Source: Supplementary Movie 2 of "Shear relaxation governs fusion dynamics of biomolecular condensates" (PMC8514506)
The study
The authors make droplets in vitro, without cells, by mixing oppositely charged macromolecules. They use optically trapped polystyrene beads to measure the viscous and elastic moduli and interfacial tension of four droplet types, and compare these with how fast droplets fuse.

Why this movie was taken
It illustrates the droplet-stretching experiment. It is a single brightfield view, with no fluorescent marker, of one polylysine:heparin (pK:H) droplet (100 µM each, 1.0 M KCl, 50 g/L Ficoll70, room temperature). The droplet is suspended by two trapped carboxylate-coated beads, 2 µm in diameter, at opposite poles; these are the two bright spots with dark rims. The traps themselves are not visible. The right trap is held fixed; the left trap is pulled to the left at slightly under 0.05 µm/s, by 0.5 µm in total. The paper does not identify the fainter spots inside the droplet. Playback is four times recording speed; no clock is printed and the frame interval is not given. Scale bar 5 µm.

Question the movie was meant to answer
What happens to the shape of the droplet and the positions of the two beads, if anything, while one trap is slowly moved away from the other?

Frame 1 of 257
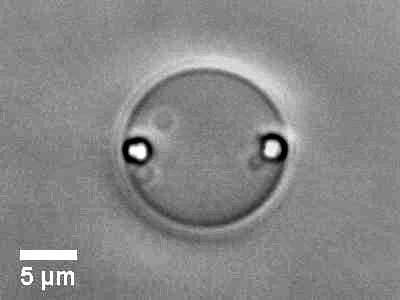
The droplet is a condensate of polylysine, a polycation, and heparin, a highly sulfated polyanion. Attraction between opposite charges, together with counterion release, typically holds such chains in a dense liquid phase, while 1 M KCl screens the charges and probably keeps the bonds short-lived enough for chains to rearrange. Ficoll crowds the surrounding solution. Molecules at the surface have fewer favourable partners than those inside, so the interface carries tension and pulls the droplet toward the shape of least area.

At present that tension appears to dominate: the outline is smooth and close to circular, about 14 µm across, with no obvious points drawn out at the poles. The two beads sit at opposite poles, just inside the boundary with their outer edges against it, so they seem to be largely wetted by the dense phase and able to push the interface outward from within. The faint round spots near the beads are unidentified; they could be vacuoles of dilute phase or out-of-focus particles.

Moving one trap will load this interface. Under a pull this slow, a liquid should have time to flow, so resistance should come mainly from interfacial tension, with any lasting elasticity of the network adding to it. One frame cannot show whether the droplet already bears some load.

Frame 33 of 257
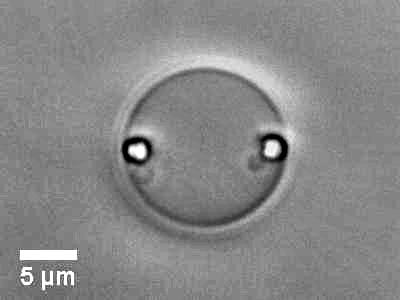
The droplet starts to be pulled. Both beads rest for the first 20 or so frames; then the left bead begins a slow, steady drift, about 0.03 µm outward and 0.025 µm sideways by frame 33, while the right bead does not move. The outline stays near-circular. So small a load says little yet about tension or elasticity, but the start is gradual, as expected when the trap sets the pace.

A larger movement is unrelated to the pull, because it precedes it. The faint ring beside the left bead shrinks to a bright spot, drifts almost 2 µm toward the nearby rim and is gone by about frame 19. Another bright speck shows briefly beside the right bead, from about frame 21 to 25. In the same paper's movie of a bead oscillating in a settled droplet, a similar ring turns into a bright spot in the solution outside. These are therefore probably particles floating above or below the droplet and changing depth, though passage through a liquid interior is not excluded. The other faint spots stay beside the beads.

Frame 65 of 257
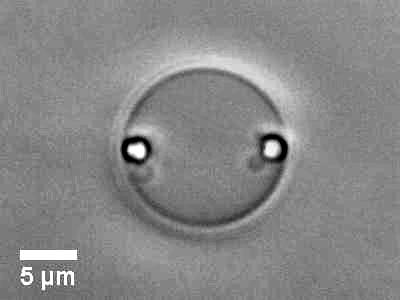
The droplet is taking up the pull. The left bead moves outward steadily, reaching about 0.1 µm from its starting place, without any jump. It also slides about 0.08 µm sideways, toward the level of the right bead, in fixed proportion to its outward motion. That fixed ratio suggests a trap path slightly oblique to the line between the beads. The right bead stays within about 0.01 µm of its place, so almost all of the movement goes into a bead separation less than 1% greater than before, with no measurable narrowing between the flanks.

A bead wetted by the dense phase cannot move outward freely: pushing the interface adds surface area, so tension should push back and the bead should lag behind its trap. With the traps invisible, that lag cannot be read from this bead, and so small a shift cannot separate tension from network elasticity.

The ring-shaped inclusion beside the left bead stays in place with about the same contrast, so it reveals no growth or internal flow.

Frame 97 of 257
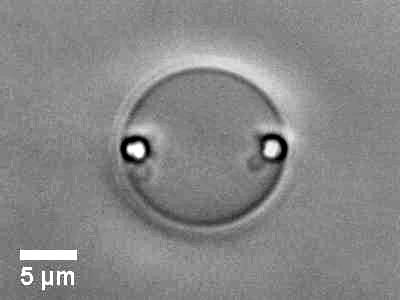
The droplet keeps yielding at a constant rate. The left bead is now about 0.17 µm outward of its start and 0.12 µm sideways, while the right bead has moved inward by about 0.02 µm at most, so the separation has grown by about 0.15 µm. This steady pace in the trap's direction makes stretching well supported.

The dense phase stays continuous around the moving bead: the bead neither breaks through the interface nor draws out a visible tip, so the interface probably moves outward with it. The lower flank has shifted inward by a few hundredths of a micrometre, but the opposite flank has shifted outward by a similar amount. The droplet is therefore being carried along between its two beads rather than narrowing, as expected for a body anchored at both poles when only one is moved.

Polylysine and heparin probably rearrange as the shape changes, leaving tension as the main restoring force, though steady creep alone cannot rule out an elastic network. The ring-shaped inclusion keeps its place beside the left bead.

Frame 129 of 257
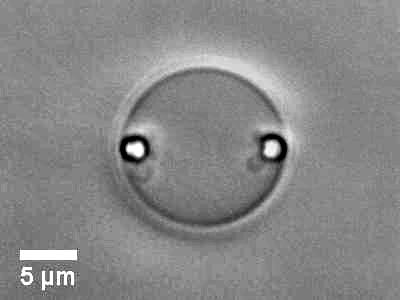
The droplet continues to lengthen at the same steady rate. The left bead moves outward by about another 0.07 µm, to 0.23 µm in all, with 0.17 µm of sideways motion, and the separation has gained about 0.2 µm. The outline is now very slightly more elongated along the bead axis, but its height across the flanks has changed by no more than 0.02 µm and the interface draws out no tip, so the deformation is probably concentrated near the pulled pole.

The right bead has now shifted about 0.03 µm toward the left bead. A droplet under load should do this, because it transmits the pull to the far bead and draws it off the centre of its fixed trap until trap force and droplet resistance balance. The bead shifts along the pull and not across it, which favours load transfer, although a drift of the view along that line could still mimic it.

The inclusions stay beside their beads and reveal no internal flow. The balance between tension and network elasticity remains open.

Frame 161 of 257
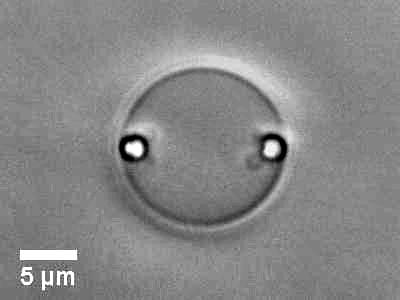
The droplet keeps lengthening under the slow pull. The left bead is now about 0.3 µm outward of its start and the right bead about 0.04 µm inward, so their separation has grown by 0.26 µm, a strain of about 2%. The right bead's continuing small shift supports load passing through the droplet. The left bead's sideways motion has brought it level with the right bead.

The dense phase still envelops the bead without drawing out a tip. Tension probably spreads part of the deformation over the whole surface, as polylysine and heparin rearrange to supply the small flow needed. Any narrowing is no more than about 0.03 µm. The lower flank moves inward further than that, but the upper flank moves outward, because the whole droplet is carried along with the moving bead.

The ring-shaped inclusion between the left bead and the rim disappears abruptly, within about two frames near frame 155, without visible travel, while its counterpart by the right bead persists. Sudden escape from focus is likelier than dissolution, which should be gradual. Only a faint spot at the bead's inner edge remains near its place.

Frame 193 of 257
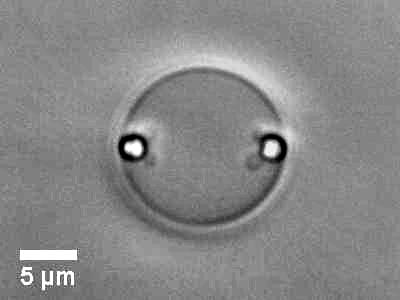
The droplet keeps stretching smoothly. The left bead reaches about 0.37 µm outward while the right bead has been drawn about 0.055 µm inward, so the separation gained is about 0.32 µm, or 2.7% of the starting distance. The right bead's displacement grows in step with the stretch: the droplet resists like a spring, through tension, network elasticity or both, but one much softer than the trap that holds that bead. The left bead now passes beyond the level of the right bead, so its sideways motion cannot be tension aligning the two; an oblique trap path is likelier.

The moving bead still draws out no tip. The flanks narrow by perhaps 0.04 to 0.05 µm, less than an evenly stretched body of constant volume would show, so much of the deformation probably stays close to the poles.

A faint dark spot becomes clearer at the inner edge of the left bead. It lies nearer the bead than the ring that vanished, so it may be that object at a new position and depth, or a different one.

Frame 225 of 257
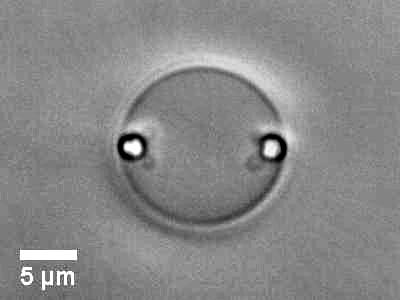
The droplet is still giving way to the pull. The left bead is now about 0.44 µm outward of its start and the right bead nearly 0.07 µm inward, so their separation has grown by about 0.37 µm, or just over 3% of the starting distance.

The right bead serves as the force gauge. A suspended droplet should pull both beads inward with nearly equal force, and the fixed trap's bead has been drawn off by somewhat under a fifth of the stretch. If that is load and not drift of the view, the droplet is less than a fifth as stiff as the trap. The left bead should lag its own trap by a similar amount, which its outward shift of 0.44 µm against a pull of 0.5 µm allows, although the oblique path and the scale make that check rough. The right bead's displacement has grown with the extension from the start, without the early step that a mainly viscous resistance would give at constant speed.

The interface follows the left bead without a tip. The inclusions keep their places beside their beads, so they reveal no internal flow.

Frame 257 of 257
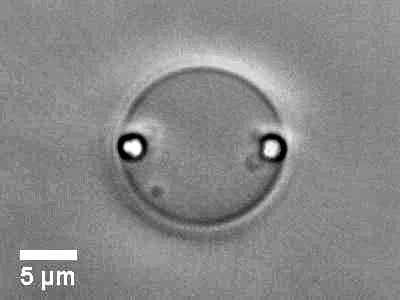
The droplet stops lengthening at about frame 231 and then holds its shape. The left bead halts in both directions within a few frames, so the trap has probably stopped; the separation stays about 0.39 µm greater than at the start. The right bead stays drawn about 0.065 µm inward and does not relax. A viscous resistance should vanish once motion stops, so a force that persists points to tension or lasting elasticity. With so short a hold and no release, those two cannot be separated.

An inclusion beside the left bead breaks away after about frame 242 and travels about 2 µm toward the lower rim, slowing at the end and becoming smaller and sharper, probably as its depth changes. It moves while the bead is still, so stretching does not carry it. Its speed, probably near 3 µm/s, is high for an object dragged through a dense phase: other peptide and DNA condensates have viscosities of about 1 to 20 Pa s (PMC10871536). A particle or small droplet freed from the trap in the thinner solution above or below is therefore likelier than a vacuole inside, but its depth is not shown.

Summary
Opposite charges probably hold polylysine and heparin together in a dense phase, while 1 M KCl helps the chains keep rearranging. Interfacial tension rounds the droplet. Two largely wetted beads push its poles outward from inside, so traps can stretch it.

No clock is printed; at the stated speed, 0.5 µm of trap travel takes just over 10 s of real time. The beads rest for about 20 frames. From about frame 22 to 231 the left bead moves at a constant rate, 0.45 µm outward and 0.33 µm sideways, then stops. The right bead is drawn about 0.065 µm toward it over the same period and stays there. The separation therefore grows by about 0.39 µm, or 3.3%. The outline stays near-circular, without a tip, break or recoil. Faint spots near the left bead drift off before frame 19, vanish near frame 155 and leave again after frame 242, while one beside the right bead remains.

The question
As one trap is pulled away, the left bead follows it outward by about 0.45 µm and the right bead is drawn about 0.065 µm inward. The droplet is carried along by roughly half the left bead's motion, becomes slightly more elongated, by 0.1 to 0.2 µm along the bead axis, and narrows by only about 0.04 µm. Much of the deformation therefore probably lies near the poles.

The movie answers clearly for both beads (frames 1, 129 and 257), and less precisely for shape, because the poles are hidden by the beads. The right bead's shift starts and stops with the pull and runs only along it, so load passing through the droplet is likelier than view drift. Without trap positions, calibrated force or release, this pull cannot separate interfacial tension from elasticity.

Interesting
First, the right bead's shift grows with the stretch and holds when motion stops. If it is load, the droplet acts as a spring about one sixth as stiff as the trap, with little viscous resistance at this speed. The proportionality is clear; its source is not. Longer holds, several speeds, and droplets of different sizes would separate tension from network elasticity.

Second, spots twice travel about 2 µm away from the left bead's surroundings, once before the pull and once after it. In the same paper's oscillating-bead movie, similar specks float outside the droplets, so these are probably particles or small droplets in the solution, some held for a time by the traps. Motion is certain; depth and identity are not. Confocal imaging with labelled polylysine, at several laser powers, would test this.

Third, the left bead's sideways motion keeps a fixed ratio to its outward motion and carries it about 0.1 µm beyond the level of the right bead. Tension pulling the beads into line should not overshoot, so an oblique trap path is likelier. Trap coordinates and a repeat without a droplet would tell.

